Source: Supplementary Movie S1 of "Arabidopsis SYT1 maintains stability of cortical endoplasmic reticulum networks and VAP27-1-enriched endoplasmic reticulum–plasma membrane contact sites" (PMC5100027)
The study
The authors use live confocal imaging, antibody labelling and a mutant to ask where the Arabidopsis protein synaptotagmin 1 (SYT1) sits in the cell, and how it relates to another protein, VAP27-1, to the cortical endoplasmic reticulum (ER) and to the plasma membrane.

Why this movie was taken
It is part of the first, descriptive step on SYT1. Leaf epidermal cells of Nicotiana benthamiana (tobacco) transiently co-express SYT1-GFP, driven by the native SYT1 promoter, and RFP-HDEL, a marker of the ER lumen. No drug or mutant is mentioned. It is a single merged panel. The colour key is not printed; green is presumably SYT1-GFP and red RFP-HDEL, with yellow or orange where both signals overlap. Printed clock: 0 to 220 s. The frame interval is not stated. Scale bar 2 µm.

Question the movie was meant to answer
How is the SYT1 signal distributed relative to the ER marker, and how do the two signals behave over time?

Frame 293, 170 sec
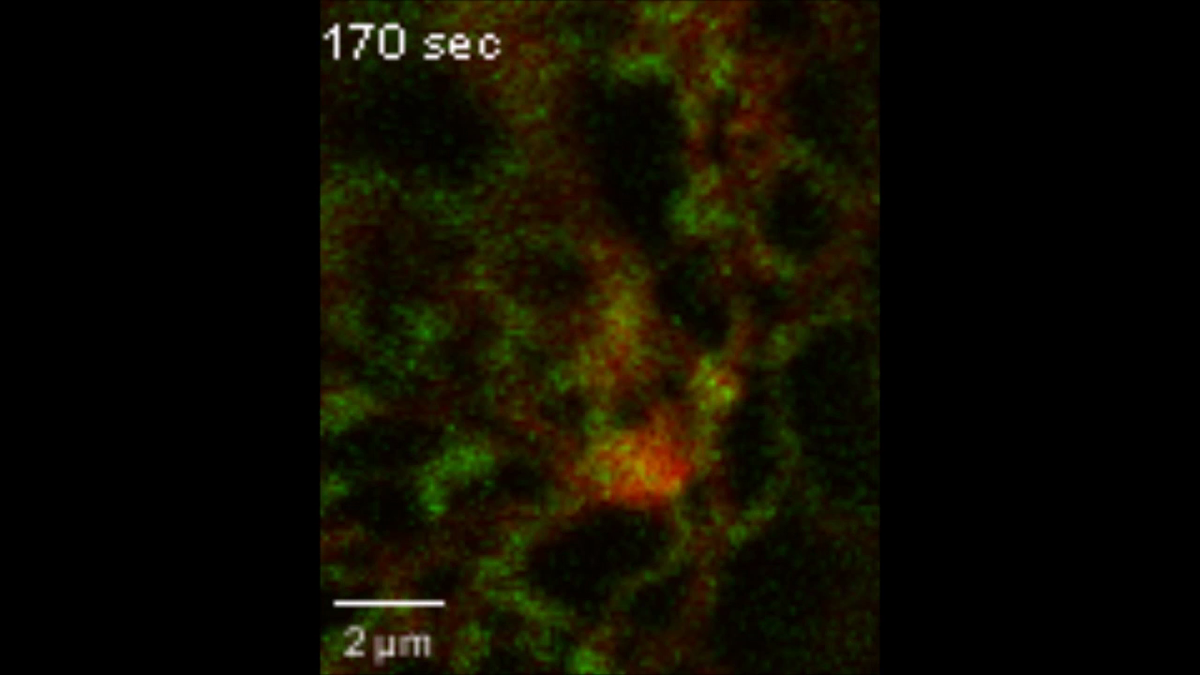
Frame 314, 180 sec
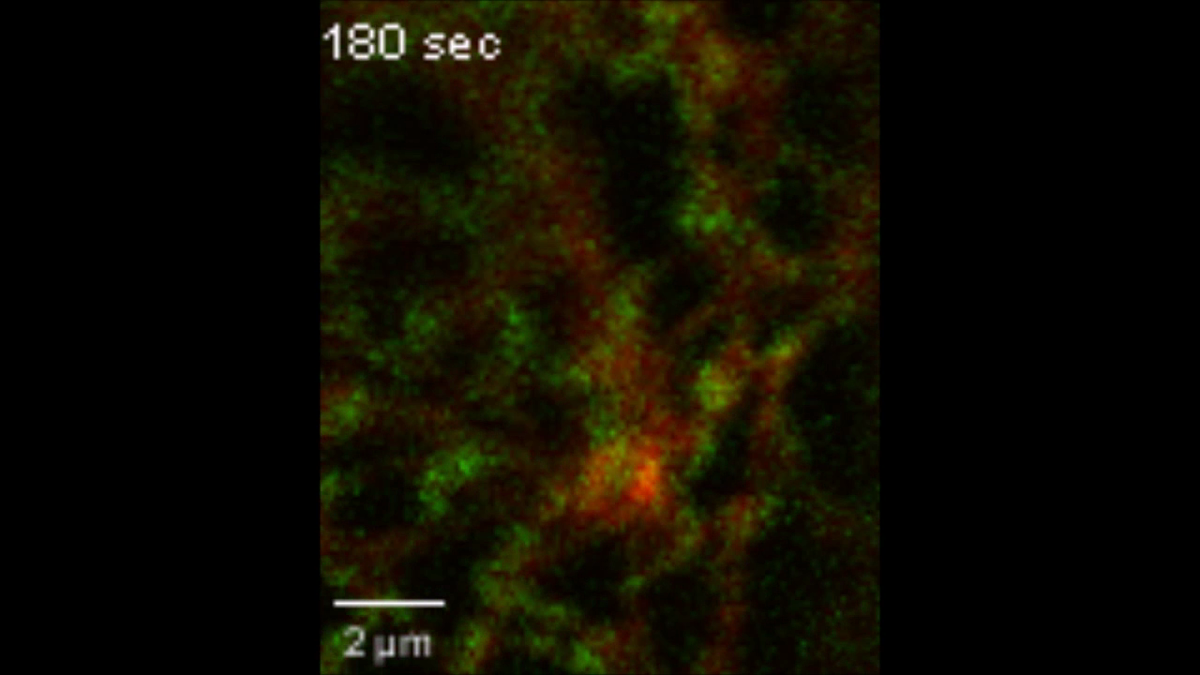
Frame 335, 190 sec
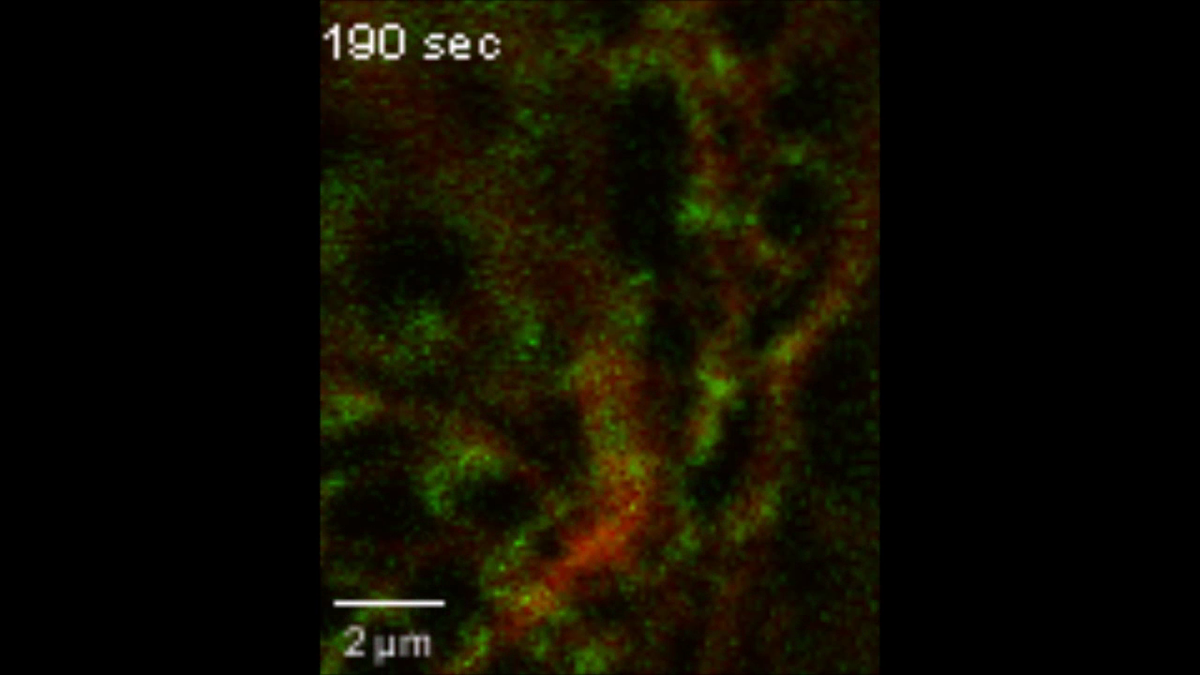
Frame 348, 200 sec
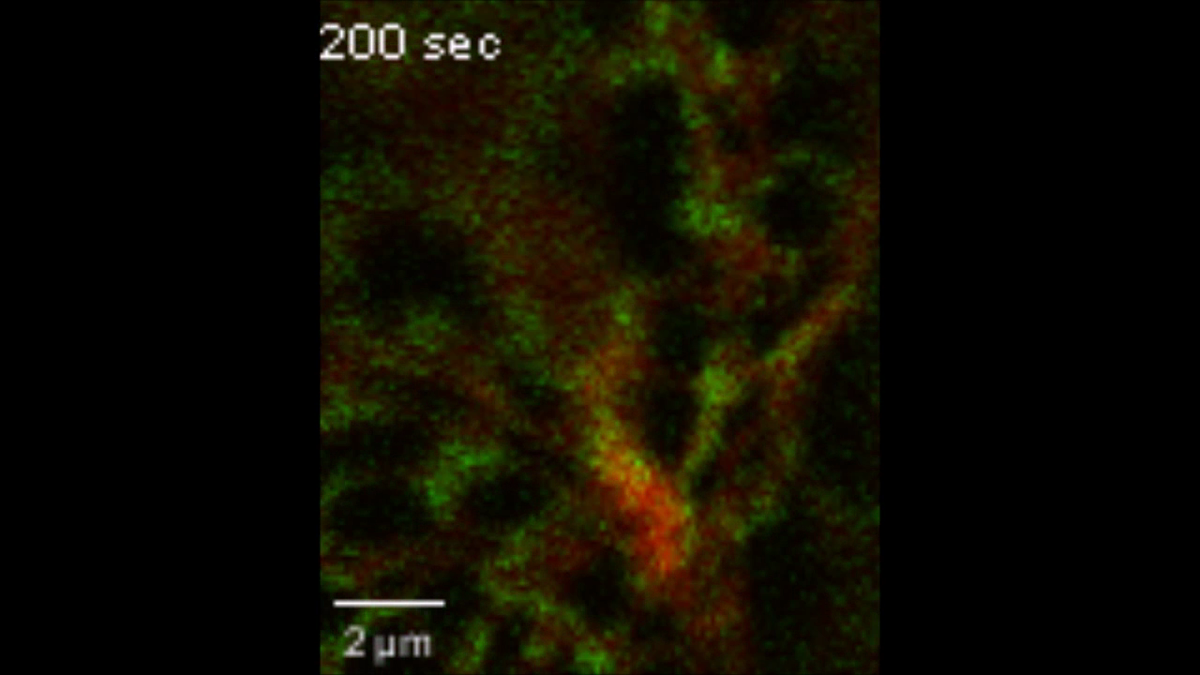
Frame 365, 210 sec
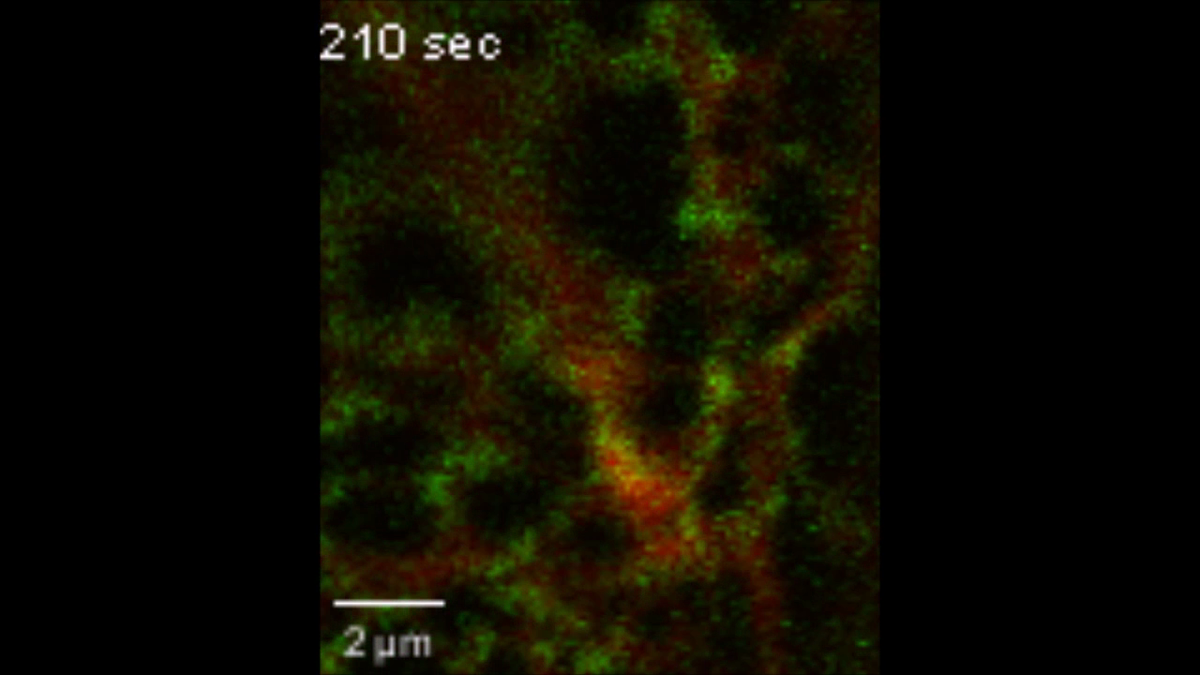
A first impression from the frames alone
SYT1 and lumen marker mix in one ER mass, then separate over about 50 s. Frames: at 170 s SYT1 and RFP-HDEL overlap through much of the rounded mass. At 180 s a lumen-rich core lies on one side and SYT1 overlap on the other. At 200 s the two markers overlap near the lower junction while the far part is mostly lumen. By 220 s a bright RFP-HDEL body has SYT1 mainly along its left and lower edges. Established knowledge: SYT1 is an ER membrane protein, while RFP-HDEL diffuses in the lumen. Inference: a swelling or sheet may form on ER whose SYT1 stays at an anchored side or curved edge, so a SYT1-poor ER region can be sorted in under a minute. Alternatively, lumen may simply enlarge while membrane signal does not, or the body may lie at a different depth from the SYT1.

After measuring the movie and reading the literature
Moving ER passes over a fixed SYT1 pattern
In one cell, a bright red patch of endoplasmic reticulum reshapes across a mostly fixed pattern of SYT1, so the two colours line up differently at each time point; nothing shows them mixing and then sorting apart, and the red label is almost certainly a mutant VAP27-1 membrane protein, not the ER lumen marker.

The claim is that SYT1 and an ER lumen marker mix in one ER mass at 170 s and separate by 220 s. It rests on one mass in one cell and six images. The tests it most needs, a z-stack and a neutral ER membrane marker, do not exist for this cell.

What was imaged. Supplementary Fig. S5 is the same cell at movie times 20-50 s and is labelled SYT1-GFP + VAP27-1-T59/60A. The other three files match Fig. 1A, Fig. 2A and Fig. 6 and carry titles for RFP-HDEL, VAP27-1 and FRAP. File names are out of step with legends, and this file is the legend's Movie S3. Red is therefore very probably an ER membrane protein, and an argument from membrane against lumen does not apply. The match is by eye.

The pixels. A red mass is there, and the colours are out of register in places, most clearly at 200 s. Correlation inside the mass is 0.44, 0.44, 0.13, 0.40, 0.56, 0.36 with no trend. Bright-pixel overlap is 0.47 and 0.45 at the ends, where a mixed control gives about 0.9. The centroid offset grows to 0.30 µm at 190 s but is 0.11 µm at 220 s. Green at the 220 s red body is 65, against 25 there earlier: the core gained SYT1 signal.

Why the colours seem to part. Within the mass, the green layout of 0-110 s still predicts green (r 0.56-0.82), while the red layout of that time does not predict red (r -0.32 to 0.35). A share of green proportional to red is added on top. So remodelling ER lies over, or joins, a mostly stationary layout. Several results limit this. Green does change together with red (0.46-0.63). The early red map predicts late green nearly as well (0.58-0.76), so the stationary layout may be fixed ER and not only SYT1 sites. In the one wild-type VAP27-1 clip measured, SYT1 was less steady than VAP27-1. Depth and cause are untested, and bleed-through is bounded only if early red bodies carry the same label.

The authors already report stable SYT1 sites, less SYT1 on motile ER, and mutant VAP27-1 on ER that stays connected to SYT1 sites. A later paper also places SYT1 on immobile tubules. The late mass is not described, but needs no sorting. The useful by-product is the mismatch between file names and legends.

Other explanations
1. Sorting of a SYT1-poor ER region within 50 s: about 3%. For: red plateau with low green at 200 s, larger offset at 190-200 s. Against: no trend, core green rises, 170 s not mixed, not one trackable body.
2. Lumen swelling without membrane change: about 1%. Against: red is very probably a membrane protein.
3. Mass at another depth than the SYT1 layer: about 35% as a contribution; it overlaps with the best explanation. For: single plane, blurred mass, old green layout persists under it. Untested.
4. All added green is bleed-through of red: about 10%. Against: early red bodies (R 167-181) have G 30-40, and the same places 22-33 later. This bound assumes they carry the same fluorophore. Settings for this movie are not stated. GFP leaking into the YFP channel would make the colours look more alike, not less.
5. Drift, focus or bleaching: about 3%. Drift is under 0.16 µm and channel means are steady from 130 s; focus change cannot be excluded.
6. SYT1 preferring a curved edge of the mass: about 3%. Against: the green layout predates the mass in the same pixels.

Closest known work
Nearest, opened: PMC5100027 (source). Same cell; same conclusion of stable SYT1 and mutant VAP27-1 on remodelling ER. Differs only in not describing or measuring the 170-220 s mass; the numbers here are all that is left as new. PMC7337092 (opened, passages): says SYT1 localizes in immobile cortical ER tubules, citing Ishikawa et al. 2018; no such mass. PMC4033215 (opened, passages): persistent tubules and cisternae among moving ER in tobacco with GFP-HDEL; no SYT1. PMC6181054 (Ishikawa 2018): tried, not in the open collection; title only. PMC7094074: search opening only; ER remodels around fixed nodes.

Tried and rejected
Trend tests inside the mass (correlation, exact ordering test, top-30% overlap with mixed control, centroid offset): no trend. Early-map prediction with shifted-map null and the same test on red: green layout old, red layout new. Early red map predicting late green: also high, which limits specificity to SYT1. Bleed-through bound. Repeated frames, drift, bleaching. The uncorrected wild-type VAP27-1 values in a check were distorted by a jump of about 190 x 131 px in that clip; the pairs across it were left out in a check. A numerical match of Fig. S5 to the movie could not be run because figures are not available to the script.

